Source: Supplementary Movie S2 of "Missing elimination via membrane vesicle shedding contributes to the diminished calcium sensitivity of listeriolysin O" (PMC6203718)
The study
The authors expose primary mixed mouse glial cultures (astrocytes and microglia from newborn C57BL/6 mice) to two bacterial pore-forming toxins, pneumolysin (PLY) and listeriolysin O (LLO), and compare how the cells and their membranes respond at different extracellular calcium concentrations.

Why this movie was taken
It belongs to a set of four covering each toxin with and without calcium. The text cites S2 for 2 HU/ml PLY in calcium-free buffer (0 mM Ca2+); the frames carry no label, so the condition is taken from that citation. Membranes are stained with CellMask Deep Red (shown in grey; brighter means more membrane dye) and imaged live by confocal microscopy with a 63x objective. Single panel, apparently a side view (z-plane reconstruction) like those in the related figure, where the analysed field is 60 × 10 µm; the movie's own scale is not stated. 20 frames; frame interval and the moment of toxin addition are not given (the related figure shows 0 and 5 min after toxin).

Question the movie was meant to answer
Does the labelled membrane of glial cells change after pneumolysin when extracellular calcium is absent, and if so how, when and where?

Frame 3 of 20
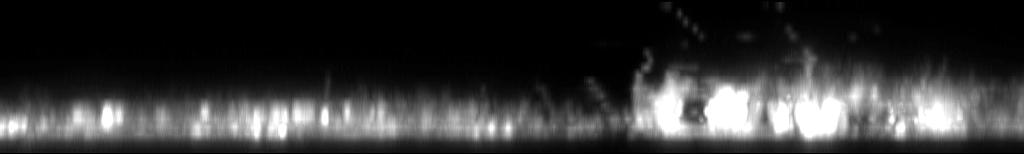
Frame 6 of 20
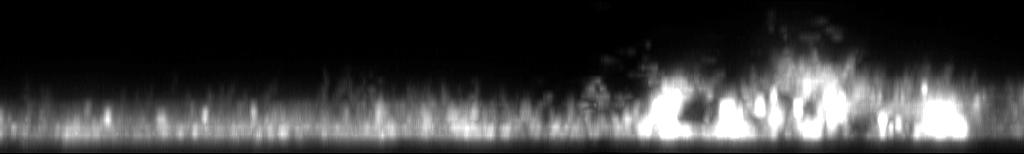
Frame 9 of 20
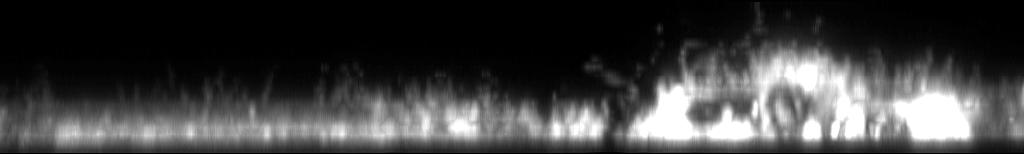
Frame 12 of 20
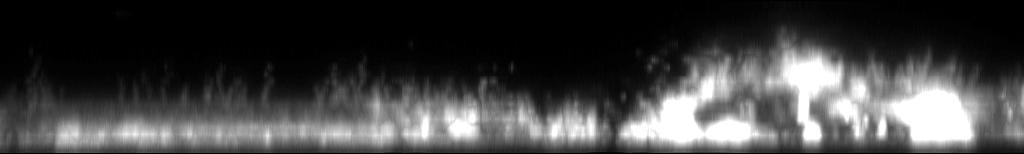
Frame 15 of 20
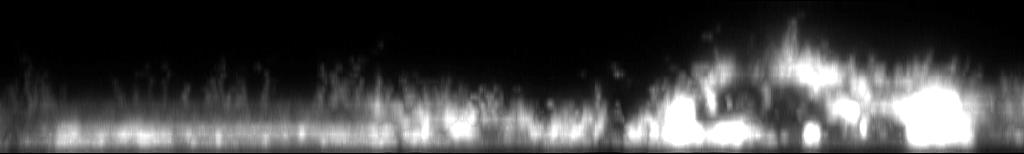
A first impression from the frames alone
Flat sheet grows upright projections that then become nearly fixed in place. Seen: the sheet surface is almost smooth in frame 1. Fine uprights are scattered by frames 3-6, dense by frame 9, and from about frame 11 much the same clusters recur at nearly the same positions to frame 20. The tall cell's edge and the material at the cleft keep moving over those later frames, so the whole scene has not stopped. Known: retraction fibres, filopodia and membrane tubules can look like this, and ATP or ion loss through pores can stop actin turnover. Inference: the sheet may thin or contract and leave rooted tubules, or grow filopodia that stall as the cells lose energy. A growth phase followed by arrest, without blebbing, would be a calcium-independent surface response different from shedding.

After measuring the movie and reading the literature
Rooted hairs gradually lengthen on a glial sheet
In one movie of brain support cells given a pore-making bacterial toxin without calcium, 18 of 25 upright hairs on the flat cell sheet lengthened while staying rooted in place with swaying tips, but there was no sudden freeze, and no toxin-free movie exists to show that the toxin was the cause.

The test that would name a cause, a toxin-free calcium-free movie, does not exist in this paper, so the account below is of shape.

In the calcium-free pneumolysin movie the flat glial sheet starts almost smooth and ends with upright hairs. Of 25 roots standing at the end, 18 lengthened by more than 8 pixels and none shortened: 13 of 17 in the far sheet, 5 of 8 nearer the cleft. The tall cell is mixed, 7 of 17 up and 4 down. Median height in the far sheet goes from 9 to 48 pixels, a few micrometres at the figure's scale (inferred). Free particles are 6-8 pixels tall, some hairs lean, and raw brightness at tip level rises, so blur and display do not explain them.

The claimed freeze at frame 11 is not supported. Fourteen of 17 far roots are traced to earlier frames, seven to frame 1, and 16 of 17 hold within 5 pixels over their last tracked points. Tips still sway, and surface similarity is 0.83 before and 0.79 after. Elongation levels off near frame 14. Against me, base similarity does rise (0.79 to 0.96) and the near sheet settles late. The tall cell's edge also quietens by frames 17-20, so the contrast with a moving scene is weak.

Nor does the sheet thin: top and bottom fall together, thickness 33 pixels at both ends, equally across the field, which is focus or stage drift. Bright internal puncta fade early; permeabilisation is only inferred.

The sister movies limit the meaning. In S3 (listeriolysin with calcium) 13 of 17 roots grew in one window but 3 of 18 in the other two. In S1 (pneumolysin with calcium) 8 of 29 grew, 5 of them in one window with vesicles drifting past. In S4 (listeriolysin without calcium) 0 of 8 grew. Growth sorts with neither calcium nor toxin, with one field each.

The paper shows the hairs in Fig. 3B but writes only of vesicle shedding. The nearest opened paper reports fast filopodia under the sister toxin suilysin; pneumolysin also promotes actin polymerisation and reshapes astrocytes independently of calcium influx. What is left as new is a live side view of rooted lengthening on glia without added calcium. I file it as a new case of a known kind, mechanism untested.

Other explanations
1. Growth then abrupt arrest at frame 11: 0.1. For: height plateau near frame 14, rising base similarity (0.79 to 0.96), near sheet settles. Against: 14 of 17 far roots predate frame 11, no step in surface similarity, tips sway.
2. Sheet thins or contracts and leaves rooted tubules: 0.1. For: top edge drops, puncta vanish. Against: bottom drops equally, thickness 33 px at both ends in the far sheet and rising from 31.5 to about 48 px in the near sheet; the tips rise in the image.
3. Pre-existing projections made visible by dye redistribution or fading glare: 0.15. For: 7 of 17 roots traced to frame 1, bright haze in frame 1 (rows 80-92 mean 32 falling to 18), projections from the start in S1 and S4. Against: raw tip-level brightness rises, tip peaks 0 to 13.
4. Axial blur, drift or compression: under 0.05. Against: free particles far shorter, leaning ridges, rigid drift.
5. As a cause rather than a shape: calcium-free buffer, flow or imaging stress without toxin, about 0.2, overlapping the above and not excluded. S3 (2 mM Ca) shows that lack of calcium is not required for growth.

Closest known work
Nearest: PMC3978165 (opened): suilysin, same toxin family, rapidly forms filopodia in human brain endothelial cells at sublytic dose. Left as new: live side view of lengthening and rooting, on glia, with pneumolysin, without added calcium.
PMC3210454 (opened, passages): PLY on primary astrocytes, actin-dependent retraction, initiated independently of calcium influx; lateral shape, no dorsal projections in the passages read.
PMC3659287 (opened, passages): PLY binds actin and promotes polymerisation; no projections in the passages read.
PMC3931818 (opened, passages): SLO pores held in 'thin outward protrusions' then shed, dependent on calcium and annexin.
PMC9865450, PMC3705283 (opened, passages): calcium-linked blebbing and shedding, no such projections in the passages found.
PMC8448080 (abstract only): projections as platforms for vesicle shedding.

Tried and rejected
Following hairs up a fixed column with a brightness threshold was unstable (median 29 to 0 between frames 12 and 13) because shafts fade midway; replaced by root-based heights that allow gaps. Large ridge heights over the cavity in S4 (43-50 px) come from the body edge falling on the lower membrane and are excluded. Single-row tip thresholds were fooled by particles. The S1 tip band is dominated by drifting vesicles, so its mean ridge heights in the right windows (14 to 21 and 13 to 26 px) are uncertain; the root count there is 5 of 14 grown. My earlier statement that S1 shows no growth was too strong and is withdrawn. Unregistered 2D correlation also showed no step at frame 11 in the far sheet.

